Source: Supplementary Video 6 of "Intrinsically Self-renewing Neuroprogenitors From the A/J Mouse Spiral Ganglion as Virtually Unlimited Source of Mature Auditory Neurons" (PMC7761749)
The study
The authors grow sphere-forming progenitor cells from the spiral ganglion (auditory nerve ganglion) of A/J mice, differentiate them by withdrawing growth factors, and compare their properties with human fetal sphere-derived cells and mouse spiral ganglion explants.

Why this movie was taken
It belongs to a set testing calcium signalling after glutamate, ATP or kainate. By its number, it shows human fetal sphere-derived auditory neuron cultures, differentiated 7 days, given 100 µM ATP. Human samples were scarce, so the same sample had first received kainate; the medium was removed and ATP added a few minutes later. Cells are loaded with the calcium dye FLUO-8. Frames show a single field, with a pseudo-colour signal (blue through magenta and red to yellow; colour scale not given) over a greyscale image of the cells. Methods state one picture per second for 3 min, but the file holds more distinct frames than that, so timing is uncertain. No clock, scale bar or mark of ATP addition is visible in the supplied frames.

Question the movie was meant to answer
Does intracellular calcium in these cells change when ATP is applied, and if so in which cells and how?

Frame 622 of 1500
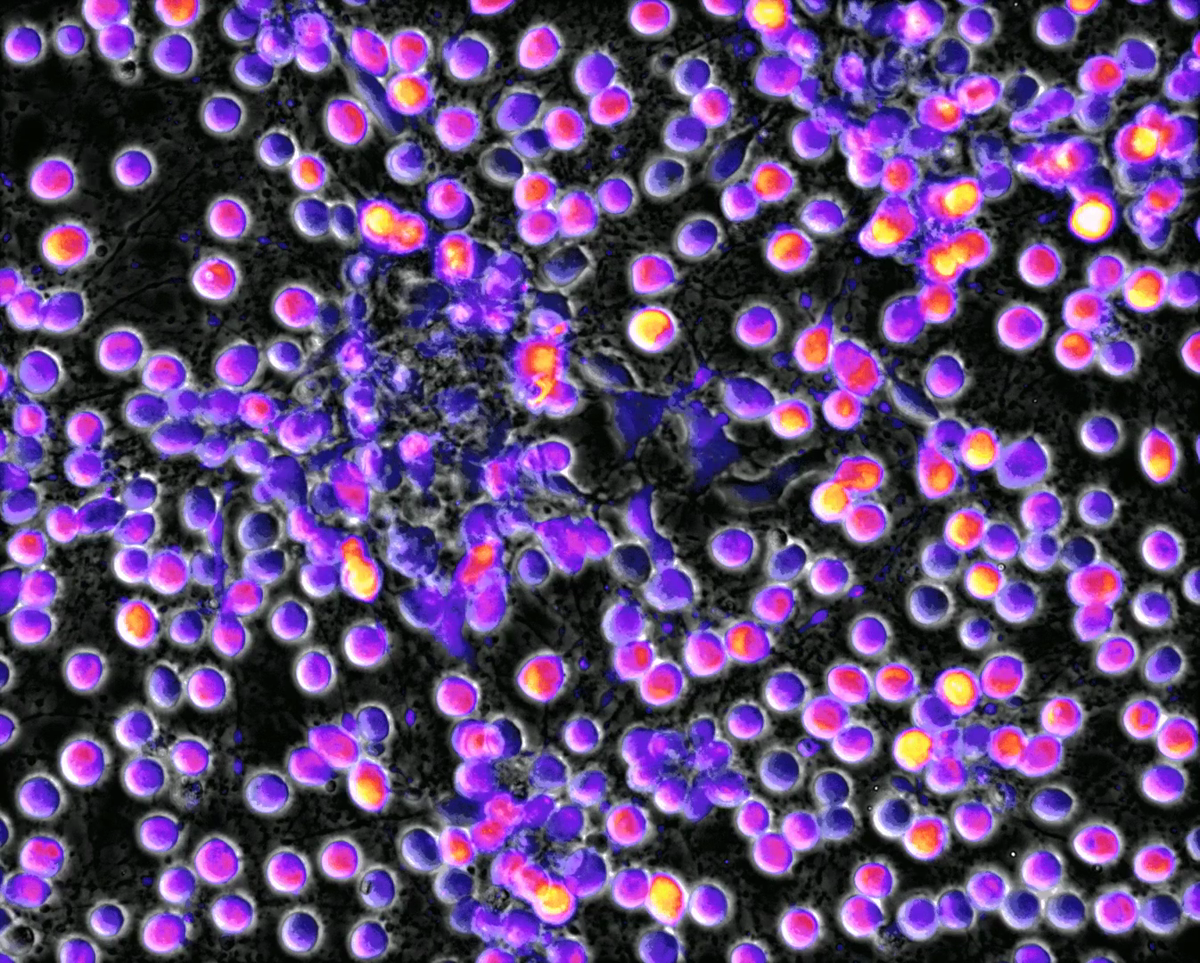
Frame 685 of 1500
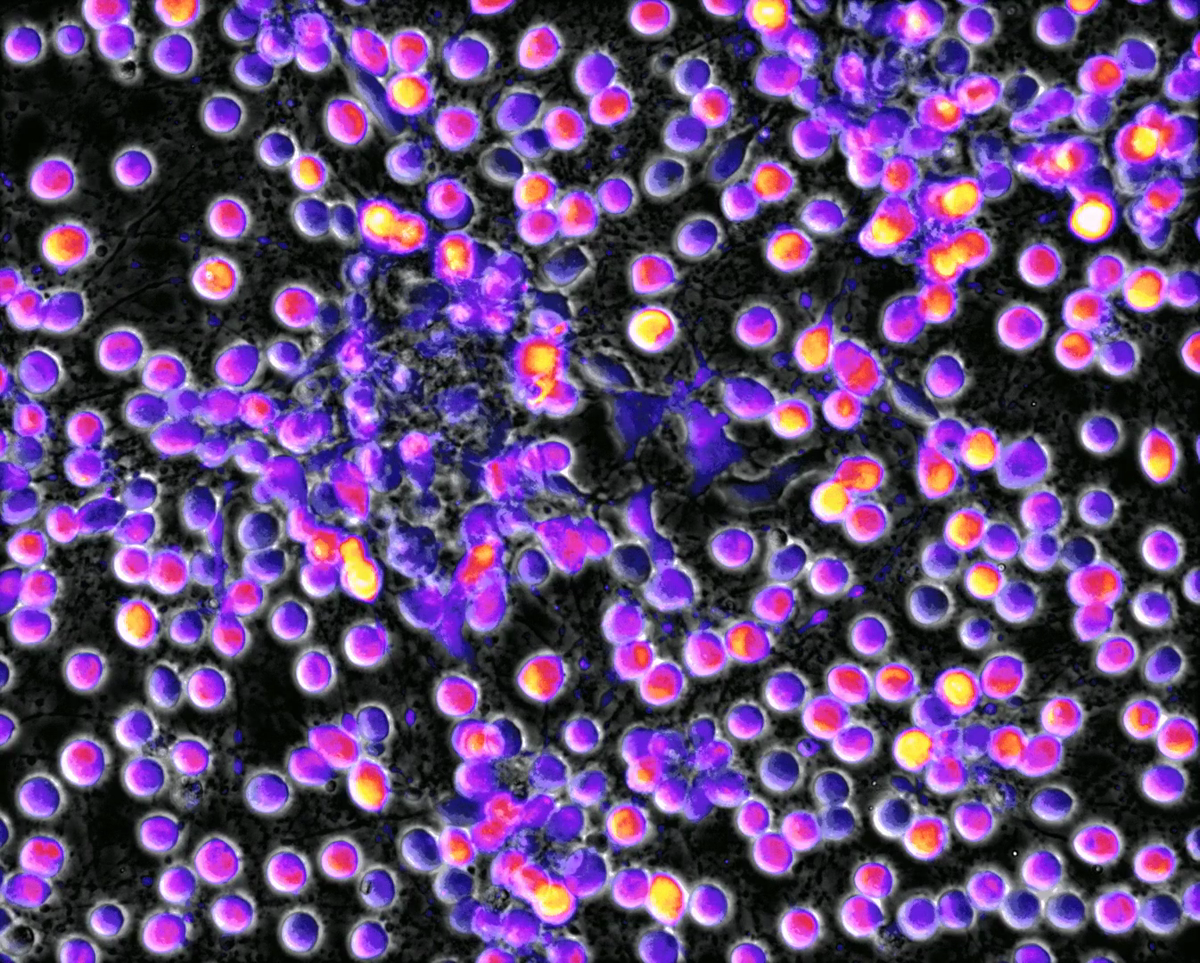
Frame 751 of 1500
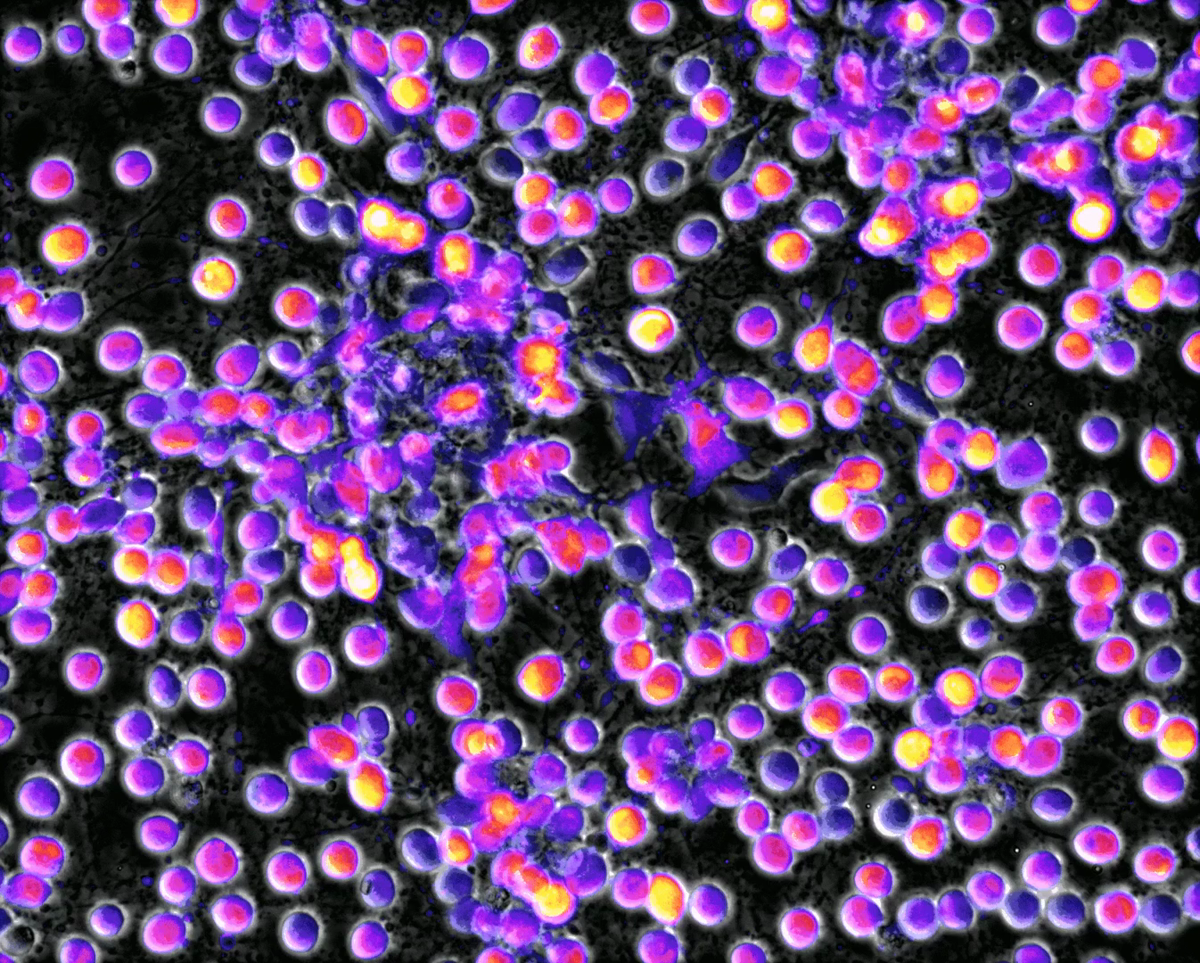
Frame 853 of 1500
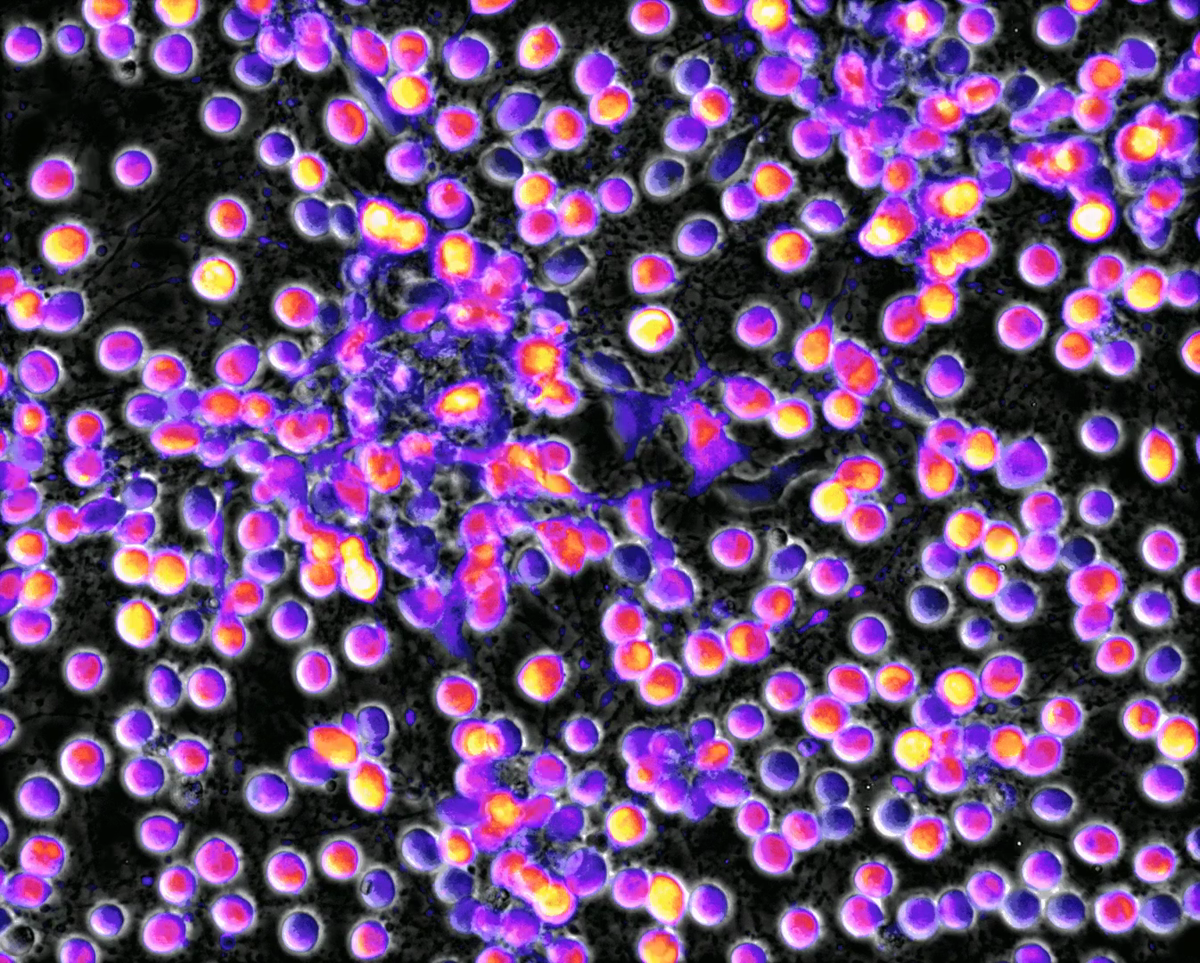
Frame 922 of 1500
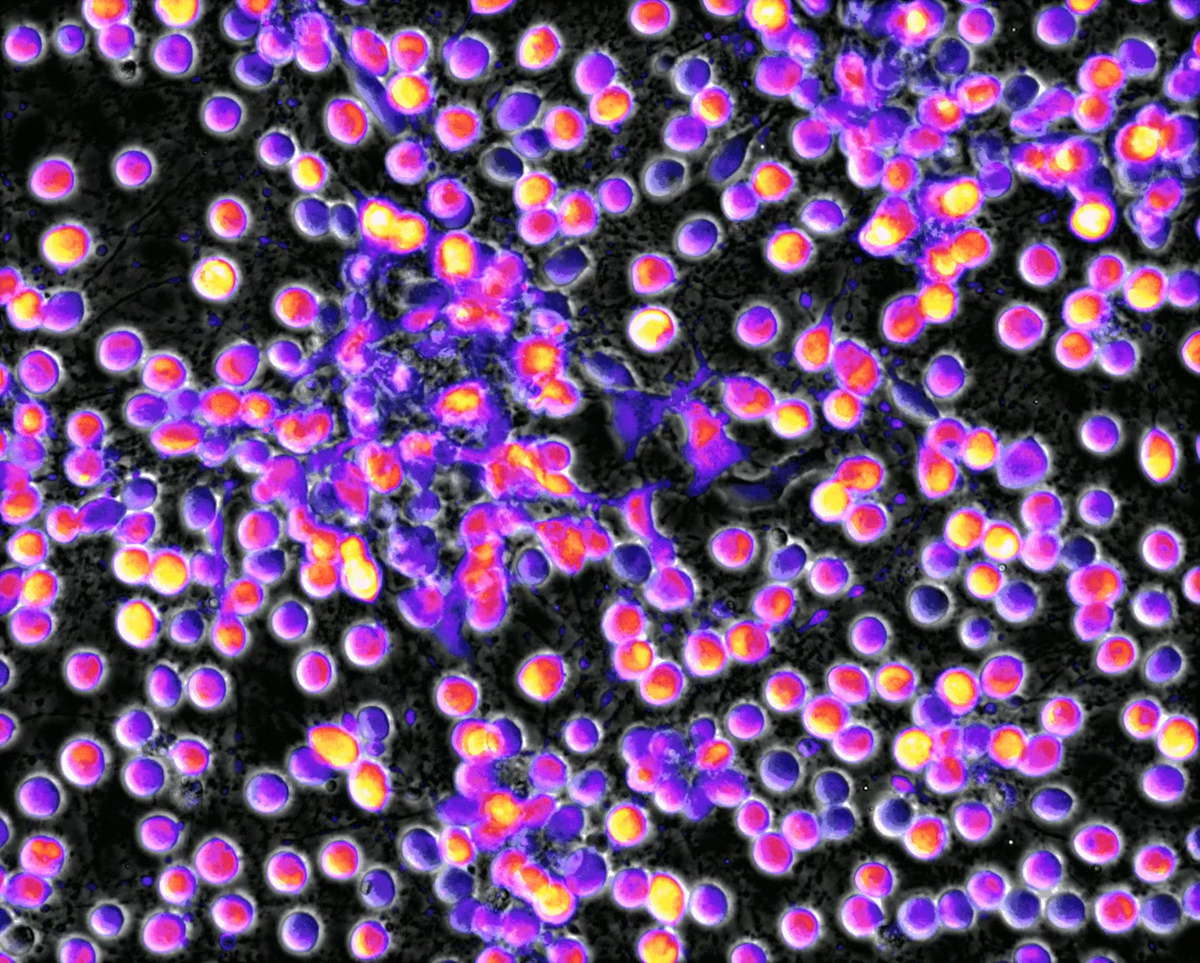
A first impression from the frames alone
Two response shapes side by side: a slow transient in a flattened cell and a ramp without recovery in a rounded cell. On the same kymograph line the flattened cell rises in a few steps, plateaus and slowly falls, while the rounded cell ramps gradually from early frames and does not fall. Sharing medium, illumination and time axis, they make a purely field-wide cause insufficient. A flat, attached cell may have P2Y-type release with working recovery, while rounded cells may have poor calcium removal, continuing entry, dye activation or poor health. Kinetics could therefore help separate a drug response from a loading or stress ramp in this movie.

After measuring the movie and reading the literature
Neighbouring cells differ in response; shape weakly predicts
After ATP in a human fetal inner-ear culture, one flat cell's calcium signal rises fast and partly falls while a round neighbour climbs slowly and stays high, and across the field such partial recovery is commoner in flat-looking cells (5 of 18 against 3 of 111 clearly round ones) yet most cells of both shapes do not show it.

The tests that could settle the cause, identity stains, receptor blockers, viability and vehicle, do not exist for this movie. What follows is kinetics and shape only, from one field.

The paired contrast is real, with corrections. Only 30 distinct images are present, each repeated about 50 frames, so the flat cell's 'steps' are image updates. Its core waits ten images, rises quickly to index 119 and falls to 71, losing 44% of its rise. The round cell climbs from the start, reaches 97 two-thirds through and then plateaus, losing 3%. The kymograph cut its bright rim, not its centre. Drift, saturation and the blur at frame 1102 do not explain the difference.

Does shape predict response? Somewhat. Of 268 responders, 26 lose over 30% of their rise: 5 of 18 low-halo (flat or clumped) cells against 3 of 111 clearly round cells (P=0.0013). Low-halo cells also rise faster, 9 images against 13. This supports the reader more than my first draft allowed; blind clustering also slightly exceeds a one-population null, and a two-component fit is preferred.

But it is not a clean split. Thirteen of 18 low-halo cells do not pass 30%; one flat neighbour climbs slowly and another is nearly silent; round and teardrop bodies also spike. Round cells start brighter, and adjusting for starting brightness shrinks the shape-recovery link from -0.23 to -0.10. Among equally dim cells, partial recovery is 3 of 9 in each shape, though these groups are tiny. Starting brightness could itself reflect cell type, so adjustment may hide a true effect. The rise-time link survives it.

Elsewhere, the shape-recovery link appears weakly in one of three movies tested (mouse glutamate), is not significant in mouse ATP and is absent in human glutamate; the rise-time link repeats in none. In human glutamate, 184 of 194 responders lose under 10%, and both round (48 of 67) and elongated cells (144 of 190) climb. So a slow unrecovered climb is not special to round cells or to ATP.

The paper plots averaged mouse kinetics and a still of this field and positive controls in the supplement; it reports no human per-cell kinetics. The nearest opened paper shows early and sustained ATP phases and receptor differences in human fetal astrocytes. Glia can be round or fusiform in culture, so shape alone does not name a cell.

Verdict: two different neighbours, and a modest, confounded shape association in one field. P2Y release, poor clearance and ill health are all untested.

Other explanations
1. Flat, attached (possibly glia-like) cells with store release and working recovery; round cells different (first reader). For: 5/18 vs 3/111, P=0.0013; adjusted rise 0.21; weak same-direction link in video 2. Against: 13/18 low-halo cells lose <30%; neighbouring flat cells disagree; 0.12 after brightness adjustment; absent in videos 3 and 5. Shape part about 0.3; specific P2Y mechanism wholly untested, lower.
2. Geometry/optics: thick cells carry more dye and out-of-focus signal, thin ones less. For: round cells brighter at start; rim contamination; grey drop/blur at frame 1102. Against: flat cell's decay begins before and continues after 1102; step there only 0.005-0.022 of the rise. Main cause about 0.12; contributor likely.
3. Poor health or calcium overload of round cells after kainate. For: sample history in Methods; early climb 86/111. Against: video 5 climbs in 144/190 elongated cells too. No viability dye; cannot be decided.
4. Purely field-wide lamp/display/bleaching change. Against: neighbours move in opposite directions. Below 0.03.

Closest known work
Nearest: PMC5601250 (opened, passages), human fetal cortical astrocytes. Same: human fetal cells, ATP, initial store release plus sustained entry-dependent phase, cells differing in P2Y1/P2Y2. Differs: brain astrocytes, pharmacology done, no flat-versus-round comparison in passages read. Left as new: only a weak, one-field kinetics-shape association in human spiral-ganglion sphere cultures.
PMC6834637 (opened, passages), urothelial cells: rapid rise, partial decay, held level under ATP; second dose slower. No shape comparison there.
PMC7020445 (opened, passages), human mixed retina: k-means of calcium traces, hypoxia not ATP.
PMC8946888 (opened, passages), trigeminal culture: satellite glia go from round to fusiform, so shape is not fixed identity; no calcium seen.
PMC10403609 (opened; only reference list matched): abstract reports P2X7-mediated ATP signals in human neural stem cells.
PMC9330736: abstract only.

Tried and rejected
Rejected: lamp/display-only cause; drift (<1 px); frame-1102 step as cause of decay; colour saturation in the flat cell (peak 119 of 255); later onset as sole reason (onset-matched rho -0.31, n=121).
Withdrawn from my first draft: 'continuum' and 'shape barely predicts'. Against them: Fisher P=0.0013, onset+position partial -0.23, silhouette above null, two-component BIC. Also corrected: the earlier 'shape link disappears after adjustment' is due to starting brightness specifically.
Not settled: kinetic groups defined by 2 clusters have AUC only 0.66 for halo. Caveats: halo is a proxy; clumps mix cells; low-halo n is 18, several in clumps; one field; 30 images of uncertain interval. Checks (second half) failed on script errors and were rerun as 23 and 40.

